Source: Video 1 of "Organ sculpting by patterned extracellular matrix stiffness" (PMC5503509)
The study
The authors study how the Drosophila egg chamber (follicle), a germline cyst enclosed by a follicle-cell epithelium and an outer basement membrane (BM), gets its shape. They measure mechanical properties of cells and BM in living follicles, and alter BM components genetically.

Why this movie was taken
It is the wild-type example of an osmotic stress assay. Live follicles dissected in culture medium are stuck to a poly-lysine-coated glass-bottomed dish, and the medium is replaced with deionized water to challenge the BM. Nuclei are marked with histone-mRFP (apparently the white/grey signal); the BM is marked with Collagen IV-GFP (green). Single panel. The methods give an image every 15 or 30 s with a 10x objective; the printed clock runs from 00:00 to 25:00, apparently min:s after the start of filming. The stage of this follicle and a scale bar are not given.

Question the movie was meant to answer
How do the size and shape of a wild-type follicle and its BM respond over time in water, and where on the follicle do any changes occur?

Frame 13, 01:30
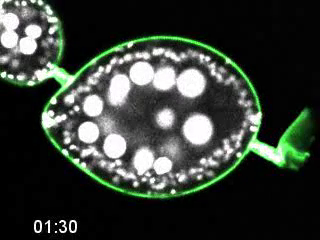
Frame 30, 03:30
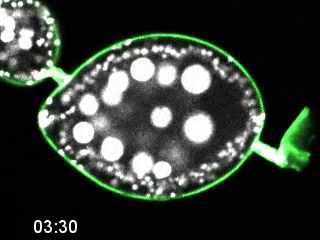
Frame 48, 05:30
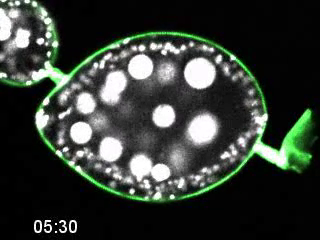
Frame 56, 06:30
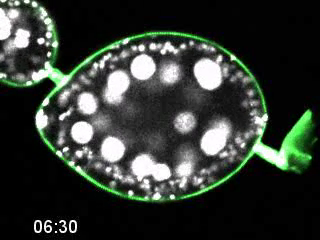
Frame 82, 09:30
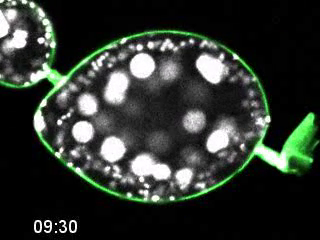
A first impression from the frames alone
The breach site is marked at least 10 min earlier by polar-cell-like nuclei lodged in the BM line. Seen: the small bright nuclei lie just inside Collagen IV at 00:00, reach its line by about 01:30-02:00, and form a bead on the contour from about 04:00 until material breaks out there at 12:30. Inference: these cells may mark a thinner or differently composed patch, may be pushed into a small pre-existing gap, or may weaken it. The failure looks predetermined at a cellular landmark. Saturated nuclear signal may hide continuous Collagen IV, and no marker identifies polar cells.

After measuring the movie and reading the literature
Egg chamber bursts where bright pole nuclei sat
In water, one fly egg chamber leaked at its rear tip where a small bright nucleus had been pressed against its outer sheath for about eleven minutes, but four other places where nuclei were pressed just as close, including the front tip, never leaked, so contact alone did not predict the burst.

Two tests decide this finding. Whether the cells are polar cells, and whether the membrane over them is weaker, cannot be tested here: there is no marker, the nuclei are saturated, and one breach is filmed. Whether contact forecasts the breach can be tested, and the answer goes against it: just before breakout nuclei touched the edge at five arcs of the contour, and one breached.

The sequence itself is real. At 00:00 two bright nuclei lie inside a continuous Collagen IV line at the posterior pole. By 01:30 nuclear signal lies within one pixel of its outer edge and stays there. A bead forms, with an outward step of roughly 1-3 px whose growth the two estimators do not agree on. At 12:30 its tip jumps outward at the same place, and at 17:30 a large nuclear mass emerges there. The anterior cluster touched the edge from the same time, with green equally hidden, and held.

Before swelling, the Collagen IV line at the later breach is about 35% below the contour median. Equal dips on the lower side and at the anterior tip did not fail, and tilt, focus and clipping remain possible. A visible pre-existing gap is contradicted by the movie and by the published still.

In the fat2 movie, one follicle burst at the anterior pole beside bright wedge-like cells, while similar posterior cells held. The paper plots the fat2 membrane as mechanically uniform, so this one burst is not explained by a soft cap. In brightfield, two wild-type follicles released material at an end, without cell detail.

The source paper already gives most of the explanation: poles of about 28 kPa against 69 kPa at the centre, less Collagen IV towards the ends, wild-type stage 7-8 bursts at the poles, and this very breach under an arrowhead. A search for polar cells found no passage. The papers opened elsewhere show soft poles or bursting, but none ties a breach to these cells.

My reading, at about 65%, is that the nuclei passively mark a place in a known weak region. What is seen is place and order in one follicle; softness at that point, cell identity and cause are inferred. A polar-cell-sized weak spot stays possible, at about 12-15%. It would need a polar-cell marker, unsaturated Collagen IV and many scored bursts.

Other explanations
(1) Cell-sized weak patch under polar cells, about 15%. For: breach within a few pixels of the bead, small outward step there from about frame 9, Collagen IV dip, fat2 burst beside similar cells. Against: 1 of 2 poles breached in each of the two follicles; dips elsewhere held; no marker. (2) The cells actively weaken or wedge the BM, about 5%. For: contact precedes failure by about 11 min. Against: contact at 4 of 5 sites was harmless; latrunculin does not accelerate bursting in the paper, which does not exclude proteolysis. (3) Pre-existing hole, about 3%. Against: continuous line at 00:00 and in the published 1 min still; only a hole below 10x resolution is left. (4) Stress concentration near the stalk, about 7%. For: breach about 20 px from the stalk on a bent contour. Against: no failure at the stalk corner or beside the anterior stalk. (5) Display or projection effect giving chance alignment, about 5%: saturation explains the 'lodged in the line' look, not the position of the breakout.

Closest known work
Nearest: PMC5503509 (source, opened): same follicle, same breach, soft poles, polar bursting. Left as new: only that nuclei contact the BM at the later breach site about 11 min earlier, in one follicle, with 4 other contacts that held. PMC6659696 (opened in passages): Rack1-depleted follicles in distilled water burst in positions more like wild type; no cell landmark. PMC11829772 (opened in passages): AFM confirms a softer posterior pole; no bursting passage found. PMC5507772 (opened in passages): polar cells and laminin; no osmotic or burst passage found. PMC10335704 and PMC12467077 (opened, searched for osmotic and burst terms, no match).

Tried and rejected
Loss of green at the bead as loss of Collagen IV: rejected, since the same loss occurs over nuclei at the anterior pole that never breached. Visible pre-existing gap: rejected. Growth of the bulge as a forecast: not kept, the two estimators disagree. The Collagen IV dip as a predictor: not kept, equal dips held. The brightfield movie as a repeat: it supports end bursting only. First ray analysis was misled by the stalk and replaced by a fitted contour; anterior readings next to the masked stalk are unreliable.

